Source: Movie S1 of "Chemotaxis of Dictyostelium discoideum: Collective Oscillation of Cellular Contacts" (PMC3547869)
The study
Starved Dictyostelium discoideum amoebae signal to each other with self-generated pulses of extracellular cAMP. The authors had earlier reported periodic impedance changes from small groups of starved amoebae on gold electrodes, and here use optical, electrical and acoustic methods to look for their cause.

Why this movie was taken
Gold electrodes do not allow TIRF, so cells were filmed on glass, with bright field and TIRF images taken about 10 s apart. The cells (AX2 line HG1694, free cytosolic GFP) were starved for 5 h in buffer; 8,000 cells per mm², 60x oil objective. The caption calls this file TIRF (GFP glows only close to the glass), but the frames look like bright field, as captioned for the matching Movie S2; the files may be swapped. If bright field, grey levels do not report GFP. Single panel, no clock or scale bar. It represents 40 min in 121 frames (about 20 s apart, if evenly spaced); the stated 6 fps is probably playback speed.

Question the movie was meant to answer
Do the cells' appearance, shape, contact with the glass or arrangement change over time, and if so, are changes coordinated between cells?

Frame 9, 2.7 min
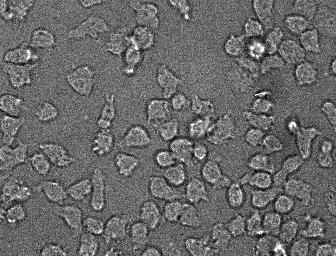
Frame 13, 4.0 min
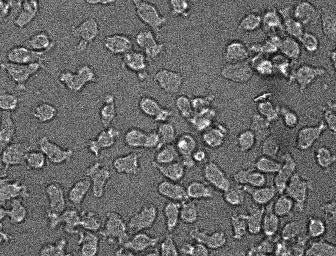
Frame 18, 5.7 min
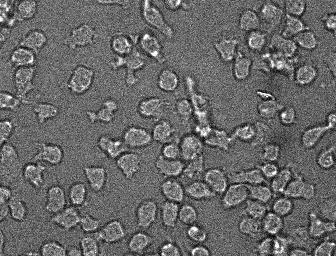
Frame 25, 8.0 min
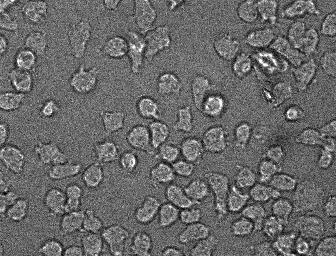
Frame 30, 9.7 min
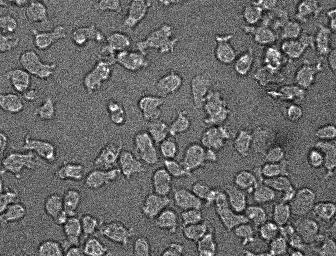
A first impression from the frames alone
A few cells round up strongly just as most of their neighbours spread. Frames: in most shared spreading episodes at least one cell becomes a tight, bright-rimmed ball while cells around it flatten: upper-right group near 2.7 min, a central cell at 8.0 min, an upper-right cell at 13.7 min, a small cell near 19.3 min, a central cell near 25.0 min, and the refractile central cell near 30.3 and 36.3-37.0 min. The notes treat these as separate exceptions, but their repeated timing suggests a link to the rhythm. Known: a cAMP pulse can trigger both contraction (cringe) and protrusion. Inference: the same pulse may push weakly attached cells over a detachment threshold while well-attached cells spread. Crowding by spreading neighbours, or simple laggards, could also do it. Some strong roundings also occur outside spreading (about 21.7 and 35.3 min), so the phase link is unproven.

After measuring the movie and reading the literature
Balled-up cells show no link to shared spreading
A few starving amoebae do ball up while their neighbours flatten, but such balls turn up at almost every moment of this film and at least three of the seven examples are one odd cell, so there is no sign that the shared pulse makes them let go.

The proposed link fails its main test. If the shared pulse made weakly held cells let go, strong balls should begin while the rest spread. Of 64 strong onsets, 7 fell in the rise to the peak, where 10.8 were expected; looser and stricter thresholds gave 13 of 111 and 3 of 38, also no excess.

Starved Dictyostelium in this field flatten onto the glass together about every 5.7 min. The paired TIRF film (the file labelled S2) shows contact light peaking near frames 9, 25, 42, 59, 75, 93 and 111. Bright-rimmed balls or piles are visible at all seven times the first reader named. But a strong ball is found in 96% of all one-minute windows, so finding one at six of seven peaks says nothing. At low threshold the same detector recovers the ordinary rounding between pulses, so it can see a rhythm.

Three of the seven balls, at 8.0, 30.3 and 36.3 min, are one cell, as is the off-phase ball at 35.3 min. It gives almost no TIRF light even when spread, so it probably lacks GFP and its contact cannot be read. It was spread at three other pulses. The 25.0 min ball is probably the cell that balled up off phase at 21.7 min.

Contact loss is not commoner during spreading: 5.2% of neighbourhoods lost over 30% of their light against 7.0% in quiet phases. At ball onsets it had fallen in 1 of 5 measurable cases in the rise and 14 of 49 elsewhere; five is few. TIRF under balls is low in 48 of 64, as weak contact would predict, but this holds across all phases taken together and says nothing about the pulse.

Crowding is associated with balls: 54 of 64 onsets have more cell material around them than ordinary round cells in the same frame, and 51 of 64 had it two frames earlier. Yet three of the seven named balls, at 8.0, 19.3 and 30.3 min, are less crowded than that median, and four by TIRF. Crowding is therefore a partial account; whether neighbours push or undercut a cell is untested.

One result leans towards some rhythm: with one jump filter, 5 of 7 sudden onsets fell 1.5-2 min after the peak. Two other settings did not show it, and it is not during spreading.

The source paper (text, Figs 4-6, 8, 10, S2-S7) plots the rhythm and states that no rounding was tied to an impedance stage. It does not discuss single exceptions. Eight searches found no report of pulse-timed minority rounding (32-34 and the opened papers 31, 36, 37). One field, 20 s sampling and seven peaks leave a rare or brief response open.

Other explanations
1) The pulse tips weakly attached cells into detachment (about 7%). For: TIRF under balls is below the same-frame median in 48 of 64 onsets and low in all 7 named (ranks 0-0.24); at 2.7 min local TIRF fell from about 17 to 2 (fixed position, so movement contributes). Against: no phase excess; no excess of contact loss; central TIRF fell >30% at only 1 of 5 measurable onsets in the rise (14 of 49 elsewhere); at 19.3 min it rose from about 1 to 8. Three named examples cannot be tested, because that cell gives almost no TIRF even when spread at f33-36 (probably no GFP, inferred). Five measurable rise onsets is too few to exclude a rare effect.
2) Brief cringe before spreading (about 7%). Not testable at 20 s sampling; a ball lasting under one frame would be missed.
3) Laggards or cells round beforehand (about 8%): fits 1 of 7 (30.3 min; round from f87).
4) Imaging artefact alone (about 3%): no splice, jump or focus break found, but a bright rim reports height and refraction as well as shape, and detections include dense piles.

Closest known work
Nearest: PMC3547869 (source, opened): same movie and rhythm; says no rounding is tied to an impedance stage; single exceptions not treated. Left as new: only a null count (7 of 64 onsets in the rise), in one field. 
PMC10165398 (opened at passages): in animal cells partial loss of adhesion triggers rounding and further loss; same adhesion-threshold idea, but forced detachment, other cells, no cAMP. 
PMC4938087 (opened at passages): strong substrate adhesion suppresses the cAMP relay response in Dictyostelium; no single cells rounding opposite to neighbours in the passages read. 
PMC7377449 (opened at passages; title and abstract): adhesion depends on strain, development and fluorescent marker; no pulse timing. 
PMC4184345 (abstract only): up to 15% of starved cells do not aggregate; not pulse-timed rounding.

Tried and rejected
Went against my reading or does not fit it: (a) jump-filtered onsets (R from <0.8 to >1.1): 7 events, 5 of them at phase 0.25-0.375, p=0.0004; two other jump settings, 8 events each, gave p=0.39 and 0.26; few events, one of six settings, and about 1.5-2 min after the peak rather than during spreading. (b) At loose thresholds onsets are phase locked (R>0.6 p~5e-10, >0.7 p~0.0007, >0.8 p~0.02), but at phase 0.36-0.47, the ordinary re-rounding after spreading. (c) Crowding fails for 3 of 7 named balls in bright field and 4 of 7 in TIRF. (d) Slightly more >50% losses in the rise at 60 s lag, 2.9% vs 2.1%, equal at 80 s, 2.4% vs 2.4%. (e) TIRF under balls is low (48 of 64), as weak attachment would also predict. 
Rejected measures: texture mask as covered area (falls when cells flatten, r=-0.91); TIRF contact of the dark cell. 
Not done: hand census of every ball; full cell tracking; comparison of substrates with weak and strong adhesion (no such movie). Contact loss is at fixed positions, so movement adds loss in both phases.

